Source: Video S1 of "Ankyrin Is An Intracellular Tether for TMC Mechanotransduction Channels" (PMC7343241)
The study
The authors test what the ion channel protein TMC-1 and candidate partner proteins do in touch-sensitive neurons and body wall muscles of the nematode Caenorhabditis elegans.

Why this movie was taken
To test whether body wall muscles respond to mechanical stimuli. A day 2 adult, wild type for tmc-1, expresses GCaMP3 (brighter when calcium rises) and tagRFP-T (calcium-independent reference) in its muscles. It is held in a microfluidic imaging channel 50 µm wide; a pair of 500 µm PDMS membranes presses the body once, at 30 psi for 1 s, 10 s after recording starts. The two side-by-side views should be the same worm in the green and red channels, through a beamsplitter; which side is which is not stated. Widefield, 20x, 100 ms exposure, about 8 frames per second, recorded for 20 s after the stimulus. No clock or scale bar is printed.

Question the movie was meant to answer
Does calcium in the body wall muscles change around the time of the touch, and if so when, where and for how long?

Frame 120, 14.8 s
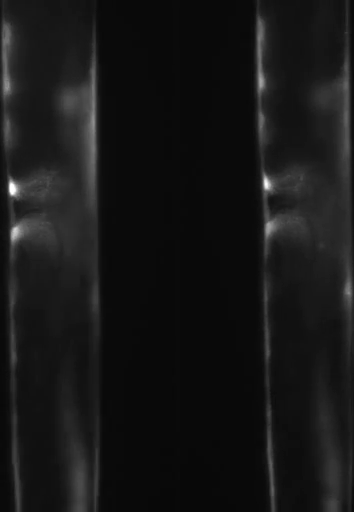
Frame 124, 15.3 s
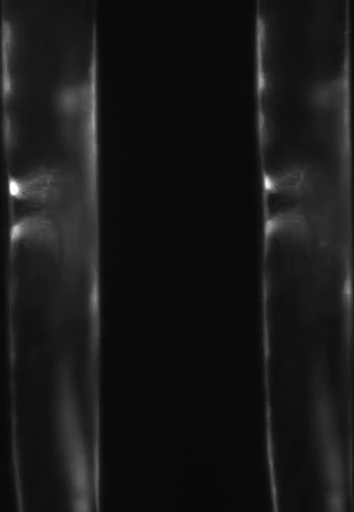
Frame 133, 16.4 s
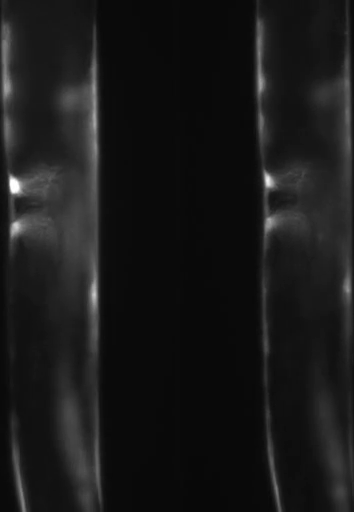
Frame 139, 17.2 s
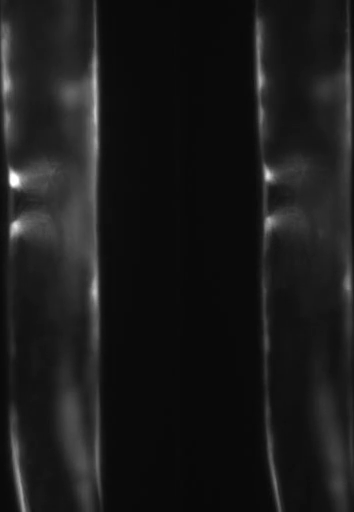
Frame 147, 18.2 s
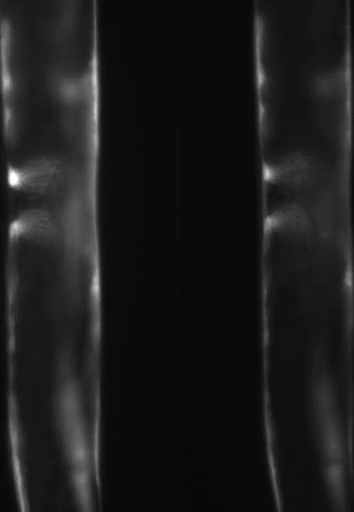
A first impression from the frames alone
Larger, delayed second calcium rise beginning about three seconds after the press ends. GCaMP3 rises modestly during the squeeze and holds. From about 14.2 s it climbs again, in several regions in turn, to about 2.2 times its pre-press level near 19 s (earlier notes), while tagRFP-T barely follows. The muscle is no longer deformed, so channels opened directly by stretch should have closed and GCaMP3 decay cannot create a second climb. Candidates are touch-evoked motor drive, slow neuromodulation, calcium-triggered store release, raised muscle excitability after stretch, or an unrelated locomotor bout or response to the excitation light. A direct sensor in muscle would most simply explain the early phase; averaging the two phases would hide this difference.

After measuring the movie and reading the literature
Second, later muscle calcium rise after squeeze
In one squeezed worm, muscle calcium rose modestly during the squeeze and much more about three seconds after it ended, mainly along the back; the source paper already plots this second rise and calls it the secondary response.

What cannot be tested comes first. There is one wild-type worm, one mutant worm, no sham press and no silenced motor neurons. The rise itself is seen; its cause is inferred.

The movie shows what the reader described. Outside the vulva, the calcium ratio is 1.32 just after the squeeze and reaches 2.06 at about 19 s, with a nearly constant red reference over the view. No frames repeat, and saturation is limited to a few dozen vulval pixels.

The rise is not even. All nine dorsal segments climb at 14.6-14.9 s, and all nine exceed their pre-press maximum. On the belly side, leaving out the vulva, five of seven do. Four of nine ventral segments first fall as the back rises, then recover at about 17 s. That looks like output from motor neurons, which drive the two sides in alternation.

Several measurements speak against reading more into it. The ventral fall stays within the range seen before the press. Opposite swings of the two sides are as frequent before the press as after it, so they do not show that touch was the trigger. Dorsal muscle at the top of the view was already rising three seconds early, and in two segments that earlier climb was nearly as fast. Correlation between the sides is weak and mixed, and both later stay high together. In the tmc-1 mutant the same opposite step appears in none of six segments.

The mutant is not silent, however. Its pooled body-wall signal rises only to about 1.2, but its vulval muscle reaches about 2.4, and three of six ventral strips reach 2.0-2.8. With one worm this is a lead.

The source paper already reports the second rise as 'a secondary calcium increase, probably caused by muscle contraction', boxes it in Fig. 3F and 3H, and quantifies only the early window. The reader's fear that the phases were averaged is thereby answered. The published mean peaks near 21 s, which supports a link to the press across worms, though it is a smooth ramp and has no sham trace. The late mean is smaller in tmc-1 and calm-1 mutants and partly restored by expression in muscle, so muscle state affects its size.

I put press-triggered motor output at about 50%, a chance bout at 25% and a process inside the muscle at 15%. The nearest other paper I opened describes both alternation and, after harsh touch, coactivation of the two sides. What is left as new is the dorsal-first timing in a single worm. The result is real, published and of modest interest.

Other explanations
Chance locomotor bout: about 25%. For: pre-press opposite swings as frequent as later ones, and a pre-press dorsal rise. Against: group mean.
Muscle-intrinsic process (store release, raised excitability, contraction as the authors suggest) as main cause: about 15%. For: muscle-specific tmc-1 raises the late mean to about 0.23 against about 0.09 in the mutant (by eye). Against: does not by itself explain 4 of 9 ventral segments falling. Landmark spacing showed no clear shortening (137.5-144.9 px), but that is a weak test without a positive control.
Slow neuromodulation or a response to the light: about 7% together; not separable without sham.
Imaging artefact: about 3%. Red dorsal-lower rises 1.36x, so motion or bleed-through contributes there, but green rises 3.56x.

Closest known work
PMC7343241 (source; passages, Fig. 3 and S3 opened): the same second rise, same assay, named and plotted. Left over: dorsal/ventral timing in one worm.
PMC7986531 (passages opened): motor neurons produce dorsoventral alternation of muscle, imaged with calcium; harsh head touch can also coactivate both sides ('shrinking'), including in wild type. So both the opposite step and the later shared high phase have known counterparts; differs in stimulus and in having no muscle calcium after a whole-body squeeze in the passages read.
PMC6162336 (passages opened): touch-evoked reversals lasting several seconds and minutes-long arousal; no muscle calcium in those passages.
PMC12633729 (passages opened): cites injection stretch activating vulval muscle (Medrano and Collins 2023, not found here).
PMC8369342 (passages opened): tmc-1 and harsh-touch inhibition of egg laying; no muscle imaging in those passages.
PMC5575793 (term search): the device; no muscle response returned.

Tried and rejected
Repeated frames: none. Illumination or bleaching: red stable. Saturation: vulval only. Body shift: ROIs tracked on red. My earlier claim that ventral muscle falls below rest: narrowed, since it stays within its pre-press range. My earlier use of opposite swings as evidence for touch: dropped, since they are as frequent before the press. My earlier statement that the mutant has only a small body-wall plateau: corrected, since thin ventral strips reach 2.0-2.8. Shortening: no clear change, weak test. One script failed and was rerun.

